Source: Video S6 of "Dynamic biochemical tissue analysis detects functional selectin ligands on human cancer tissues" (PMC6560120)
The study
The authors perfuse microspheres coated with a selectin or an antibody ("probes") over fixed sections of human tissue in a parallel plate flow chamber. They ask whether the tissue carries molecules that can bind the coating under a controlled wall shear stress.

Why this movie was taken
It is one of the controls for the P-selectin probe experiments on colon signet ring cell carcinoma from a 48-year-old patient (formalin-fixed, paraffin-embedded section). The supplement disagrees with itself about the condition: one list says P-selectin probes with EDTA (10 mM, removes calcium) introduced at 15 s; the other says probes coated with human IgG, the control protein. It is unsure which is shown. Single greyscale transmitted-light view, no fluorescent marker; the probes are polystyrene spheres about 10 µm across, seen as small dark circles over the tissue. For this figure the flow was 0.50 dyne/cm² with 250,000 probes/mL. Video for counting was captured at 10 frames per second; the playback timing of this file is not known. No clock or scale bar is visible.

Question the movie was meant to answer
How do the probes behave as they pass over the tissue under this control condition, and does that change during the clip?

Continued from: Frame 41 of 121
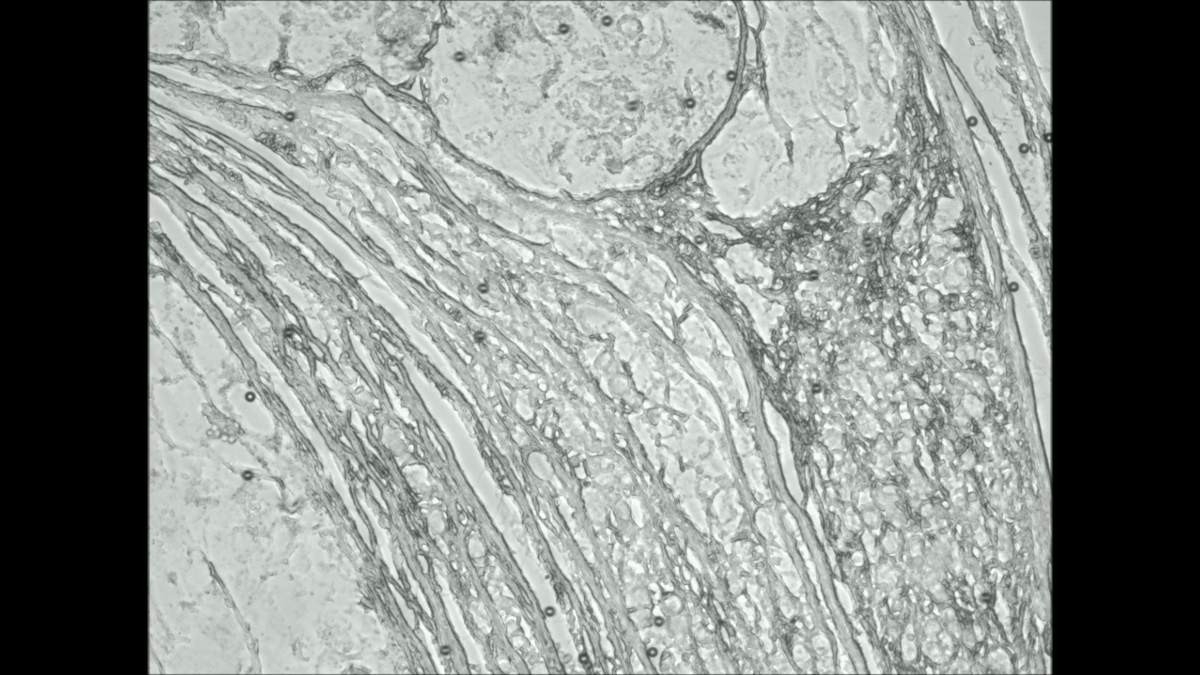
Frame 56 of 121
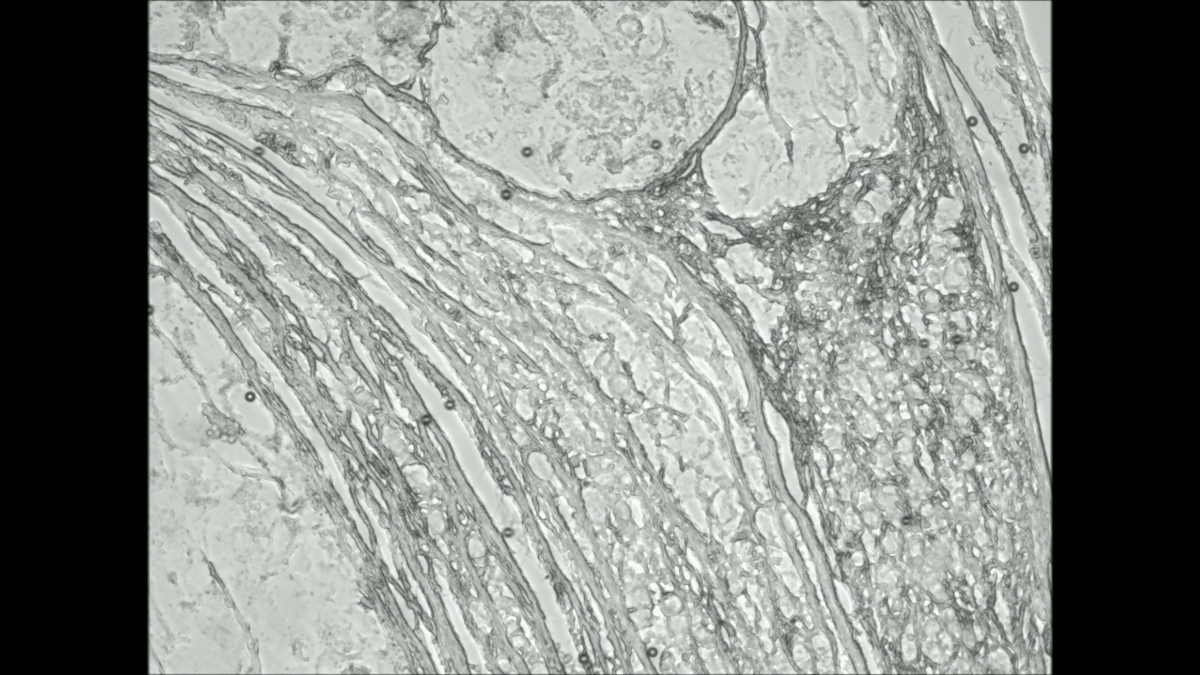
The fixed tissue lets go of one of the probes it had caught. The probe on the fibrous border at the extreme inflow edge, held since early in the clip for 38 frames, is gone from its site at frame 47, when a probe, probably the same one, lies just downstream against the next resting bead; one frame later that has moved on too. The other six hold: one beside the left pool, two in the lower stroma and three along the border. A weak nonspecific contact giving way to drag or a collision is probable, and its lone release is not the mass detachment EDTA produces in the companion recording.

Beside the left-pool resting bead another passing probe is slowed to a little over half the usual pace for about three frames, bending round the same raised material that checked one before. An obstacle, or slower fluid around it, explains repeated slowing at one spot better than adhesion does.

Three probes cross the upper mucin pool and pass over its septum into stroma without pausing. They cover about twelve to sixteen diameters per two frames, the pace seen before. The last falls steadily behind, probably because it rides lower in the shear.

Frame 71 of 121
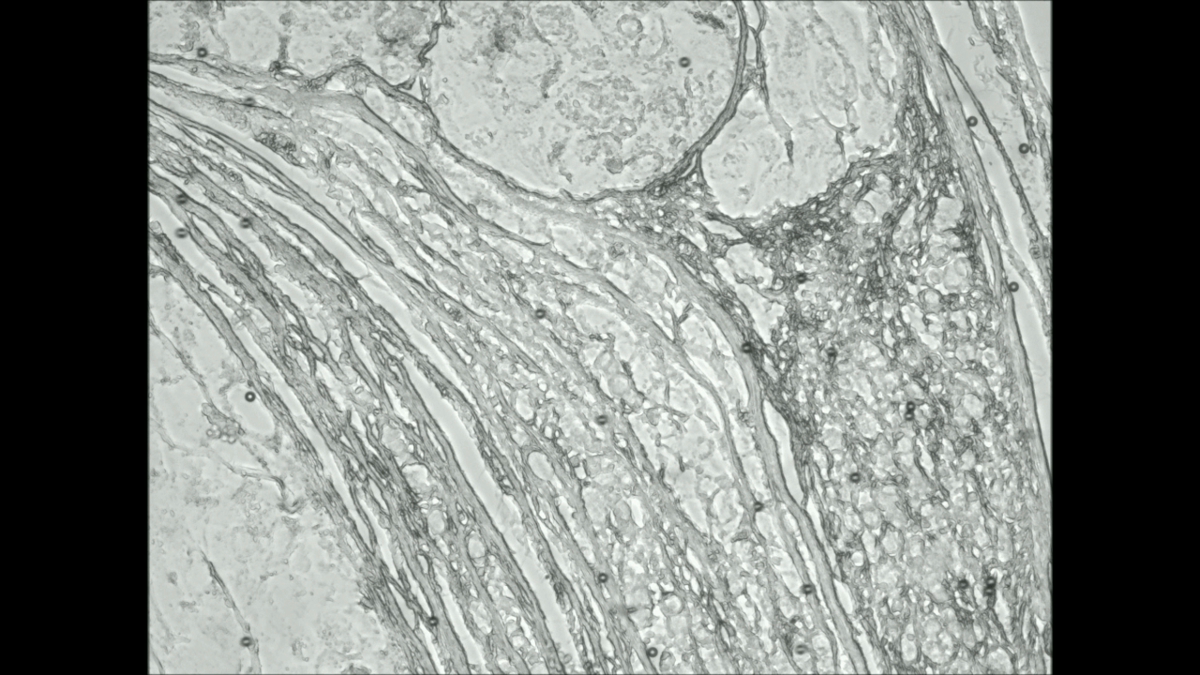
The flow delivers an uneven stream of probes, and the tissue releases another of its early captures. The lower-stroma probe caught at the start of the clip leaves its site at frame 64, when it appears slightly downstream, and is gone one frame later. It had been held for about 62 frames without creeping, so this was long arrest and abrupt release, not rolling. The remaining five resting probes hold: one beside the left pool, one in the lower stroma and three along the fibrous border.

Beside the left-pool bead a passing probe is again slowed, to between a fifth and a half of the common pace for three frames, before moving on. That is the third at this one spot, which points to local relief.

The signet-ring field nearly empties midway through the interval, then holds a loose wave of about ten, including two touching pairs. Local density thus reflects supply, not retention. Over the last two frames, probes there advance about eleven to sixteen diameters, the pace seen before. One pair is among the slowest, probably because it rides closer to the section; its steady progress argues against rolling or sticking. Isolated losses and free passage are what weakly sticking IgG probes should give.

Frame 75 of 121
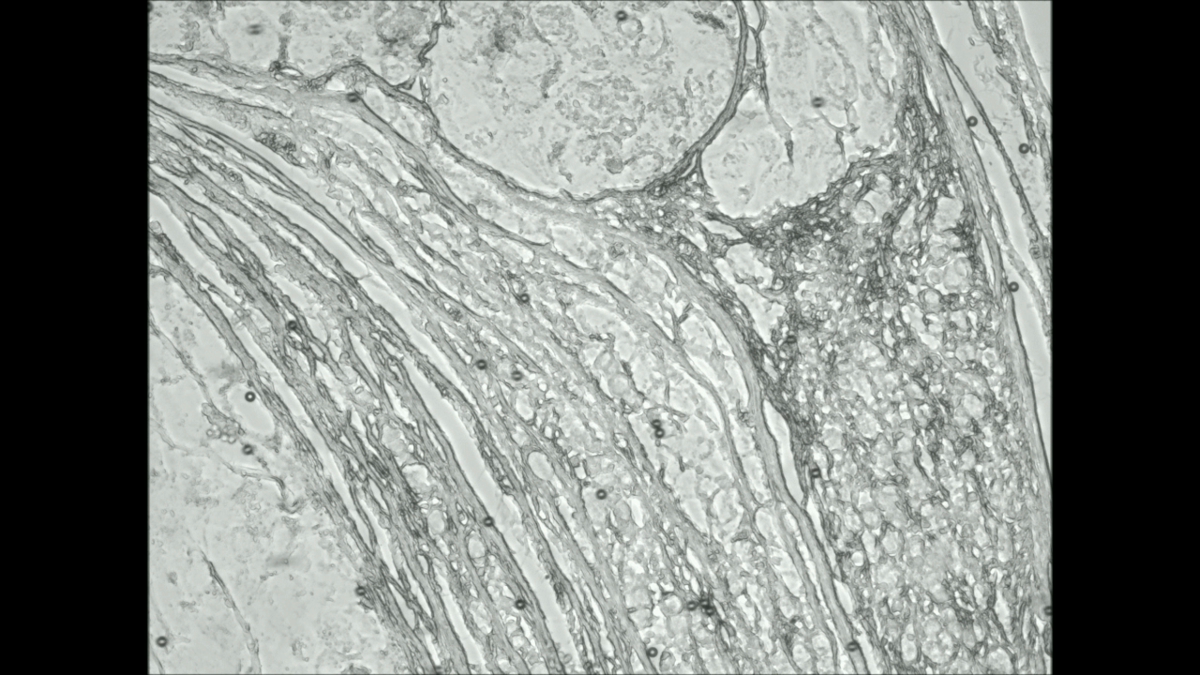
The flow has cleared the wave of probes off the signet-ring field, and the tumour cells kept none. Both touching pairs and the single probes I could follow cross the fibrous band into stroma, advancing about 25 diameters in all, so a whole cohort has now sampled this tissue without a measurable capture. A few newcomers lie behind them.

A probe from the upper mucin pool passes its septum into stroma and covers about 33 diameters, probably because it rides higher. The steps run long, short, short, long for all of these together, so the alternation is not strict, but a shared change still points to frame timing. One pair closes on the single probe ahead until they almost touch. Small height differences near the uneven section probably explain this, as both keep moving.

The same five resting probes hold. Free passage over tumour cells and mucin alike fits IgG, since the P-selectin probes of the companion recordings linger over the mucin.

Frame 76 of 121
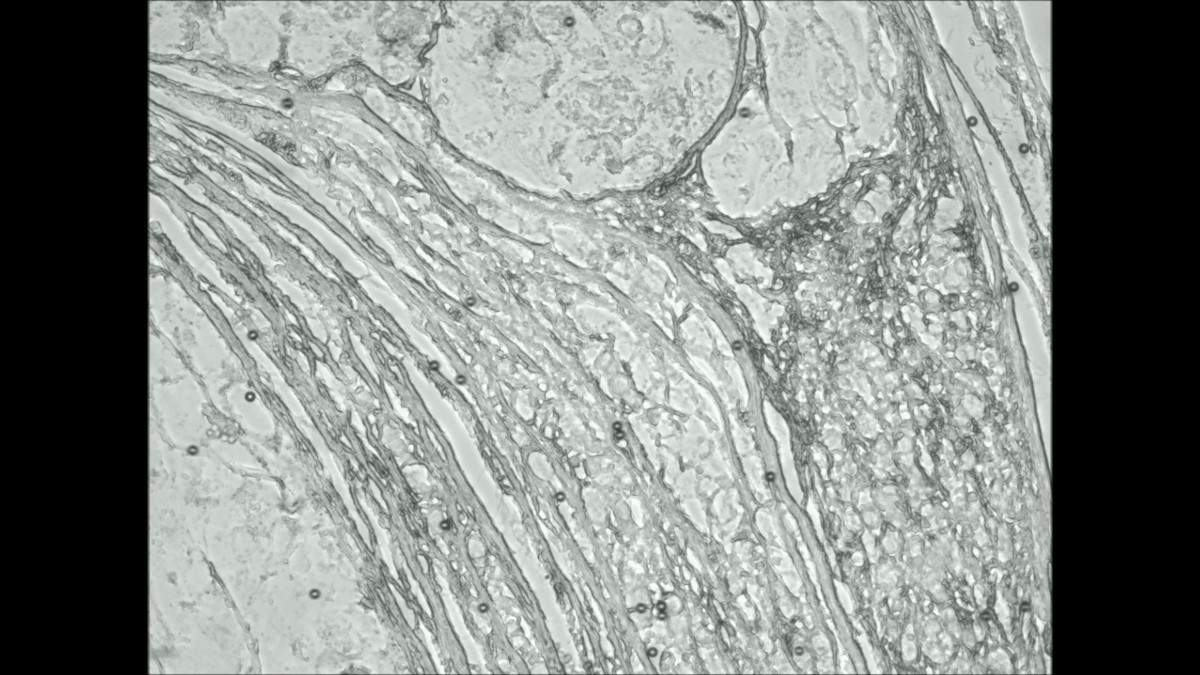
The flow keeps the mobile probes moving over the fixed tissue, and none is newly caught. Those I could match advance about four to five diameters, with two outrunning them at six to seven: one crossing the small mucin pool and one over the upper stroma. The probes leaving the tumour margin and crossing the fibrous band move as far as those over stroma and the left pool, so that boundary still imposes no measurable hold.

The single probe that nearly touched a pair now pulls slightly ahead of it. Their close approach therefore made no lasting link, and the widening gap fits small differences in height above the section. The two touching pairs remain intact, and one turns more upright to the flow, probably tumbling with its beads stuck to each other.

The same five resting probes hold. Free passage beside a few static beads, without rolling, fits the IgG control.

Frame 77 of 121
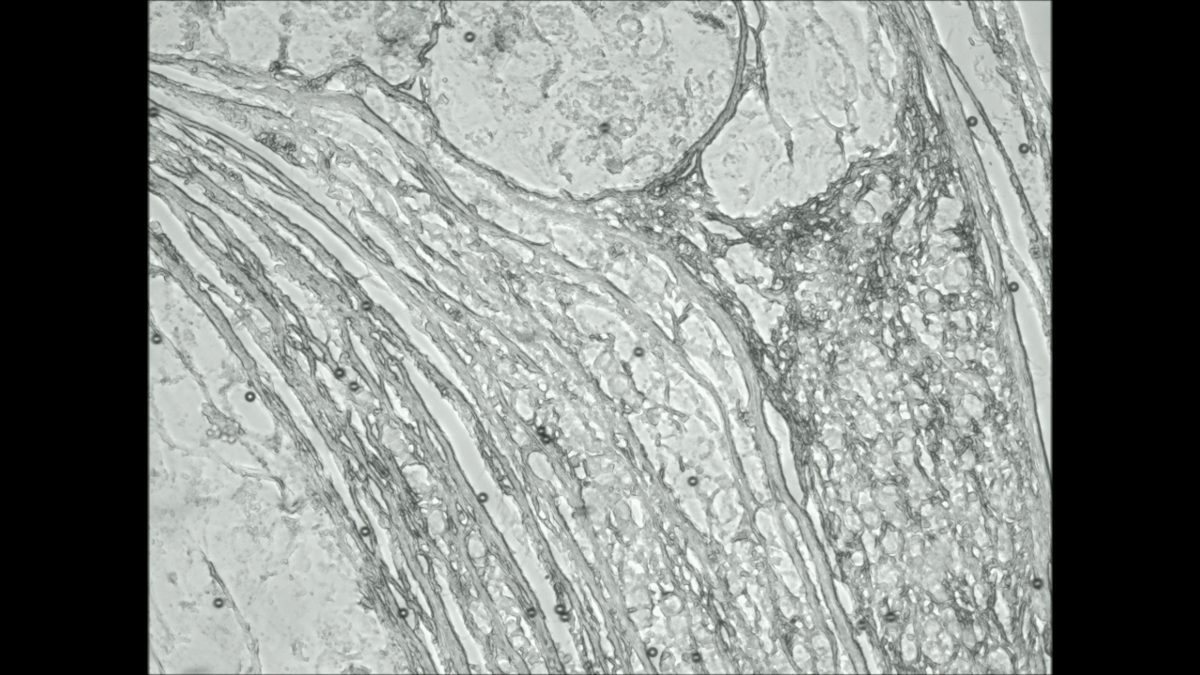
The flow carries every mobile probe onward over the fixed tissue, and none is newly held. Most advance about seven to eleven diameters, roughly double the last step, while the fastest, near the upper mucin pool, goes about thirteen. Fast and slow probes lengthen their steps alike, so frame timing again explains this better than released bonds. Probes leaving the fibrous border or signet-ring field match those over stroma and the left pool.

Both touching pairs stay intact while their axes turn from upright to oblique, supporting tumbling of beads stuck to each other. The single probe ahead of one pair keeps pulling away, while two probes crossing the stroma nearly halve their gap; both fit small differences in height above the section.

The same five resting probes hold. A probe newly visible near the inflow-side fibrous border may only be passing. Free transport without rolling fits the IgG control.

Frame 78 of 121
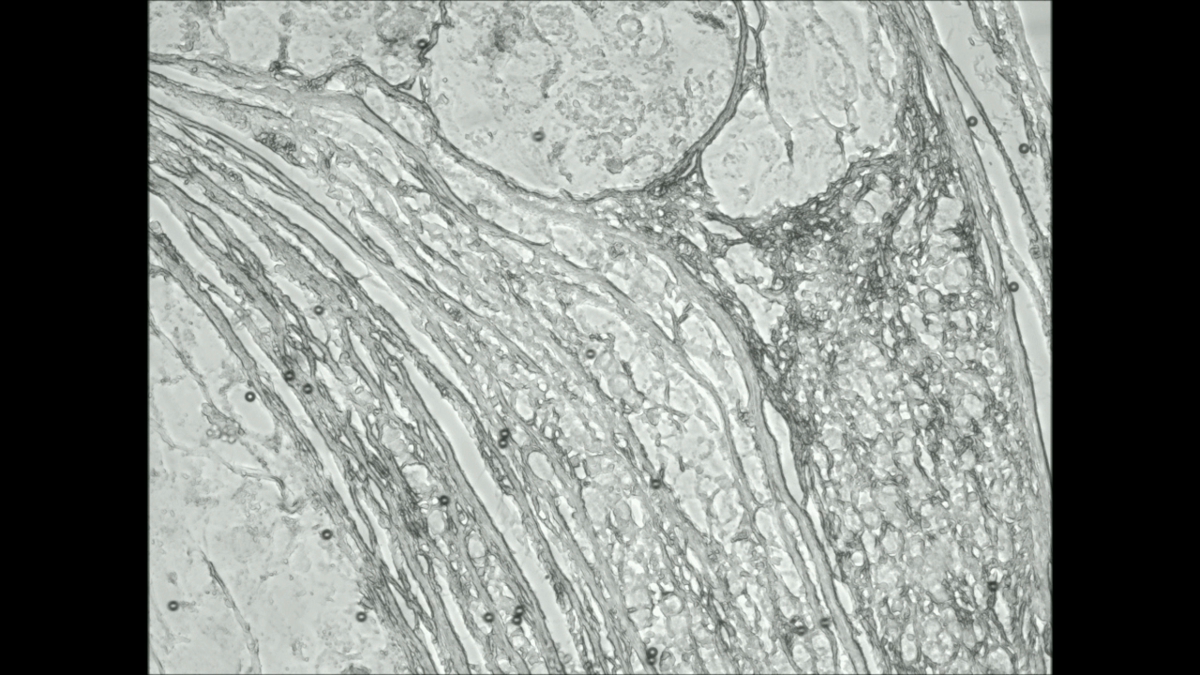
The flow still carries the mobile probes over the fixed tissue, but one has now reached the resting probe in the lower stroma, and the two lie touching or overlapping. The newcomer advanced about four diameters to get there, much like its neighbours, so it was not slowed on approach. Whether it sticks, passes or knocks the resting probe loose needs later frames; even sticking could be bead-to-bead contact rather than binding to tissue.

Most probes move about four to five diameters, and faster ones over the mucin pool and near the tumour margin about six to seven, again a shared short step. The probe left open near the inflow-side fibrous border moves on over the signet-ring field at the common pace, so it was only passing.

Both travelling pairs turn from oblique back toward upright without separating, consistent with continued tumbling. All five resting probes hold. No rolling or clear tissue capture appears, as expected of IgG probes.

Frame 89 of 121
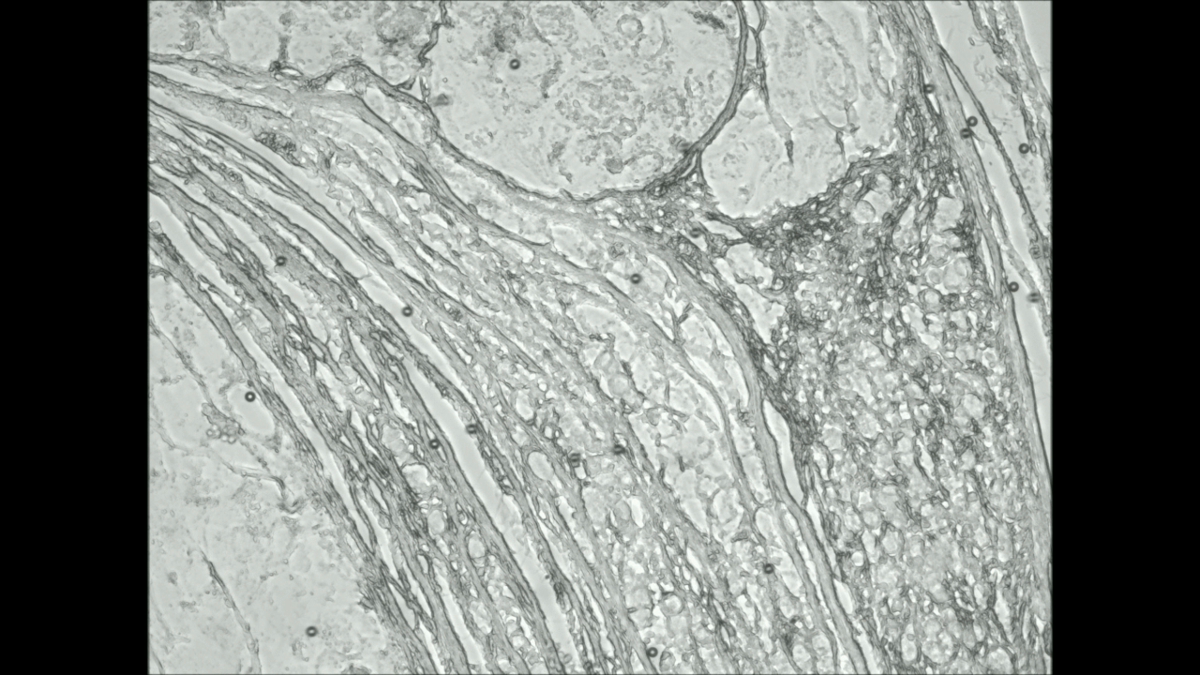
The newcomer at the lower-stroma resting probe was not held: it moved on in the very next frame at the common pace, and the resting probe has kept its place. Near contact with an already stuck bead therefore neither captured the passing probe nor dislodged the resting one.

Both touching pairs cross from stroma into the left mucin pool and leave it intact while their axes turn, the best evidence yet that their beads are stuck to each other and not to tissue. The signet-ring field has emptied again, so another group has crossed the tumour cells without a visible capture.

Over the last two frames, matched probes over stroma and pools advance about eight to ten diameters, rather less than before. Both steps belong to the short class, so frame timing explains most of it; the short step has also shrunk slightly, from about 4.8 to 4.5 diameters, suggesting a small shared fall in flow rather than adhesion.

All five resting probes hold. New neighbours beside two of them on the fibrous border may only be passing.

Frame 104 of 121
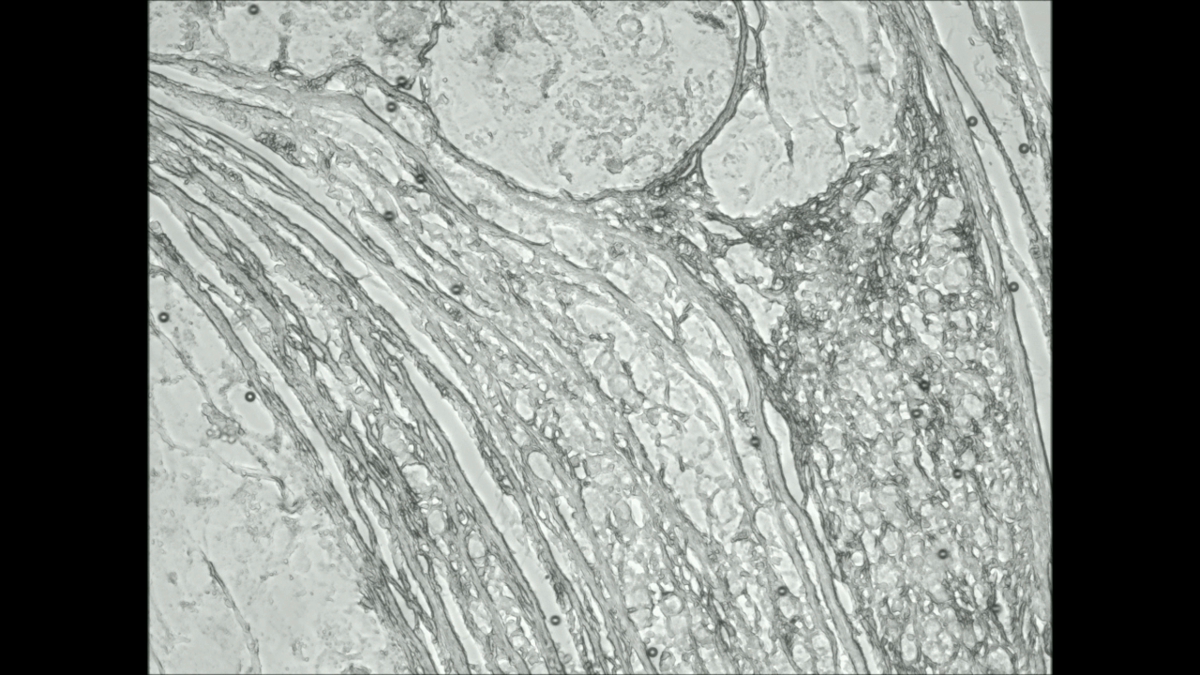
The fixed tissue briefly catches a probe and lets it go, and the whole episode can be followed. A probe crossing the stroma at the usual pace, about eleven diameters in two frames, slows on approach and stops beside dark fibres near the left pool at frame 92. It stays for ten frames, shifts slightly sideways, then leaves at frame 102, gathering speed over the next steps to reach the pool's edge about nine diameters downstream.

While held it did not creep, so this was arrest, not rolling. It lay directly against the loose fold that had been reshaped when the shed clump went by, so lodging against raised tissue is the likeliest cause, with weak nonspecific sticking possible. The sidestep before release fits a bead working its way round an obstacle. If these are IgG probes, a selectin bond is not available to explain it.

The five long-resting probes hold, and the two new border neighbours have gone, so they did not stay bound. More probes now cross the signet-ring field, with no lasting capture seen there.

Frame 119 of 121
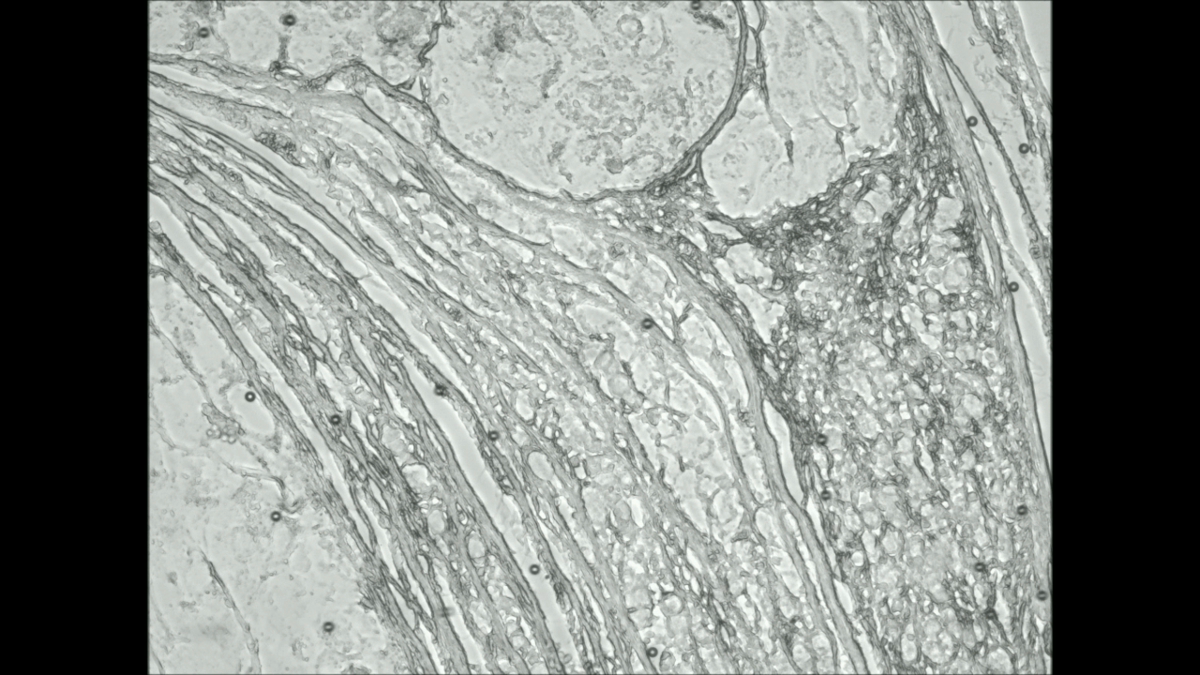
The fixed tissue again fails to retain passing probes, now across a group followed all the way from tumour cells into stroma. Probes starting over the signet-ring field cross the fibrous band without stopping, most covering about 35 to 40 diameters in seven frames, while one pulls ahead, probably riding slightly higher. Three more repeat this crossing later at a similar pace, so close passage over the tumour cells leaves no measurable delay.

The probe released from its brief arrest has left. No probe fully stops in this interval, but one is held back where it leaves the stroma for the left pool: beneath the resting bead, beside the raised material, it drops to roughly a third of the common pace or less for two steps, then recovers over the next two. Others crossing the pool farther from that material are not slowed. Passing probes have been checked at this spot before, so surface relief or the disturbed flow around it is the likely cause.

All five resting probes hold. With the clip almost over, I have seen no rolling and no synchronous release. This is what an IgG control should give.

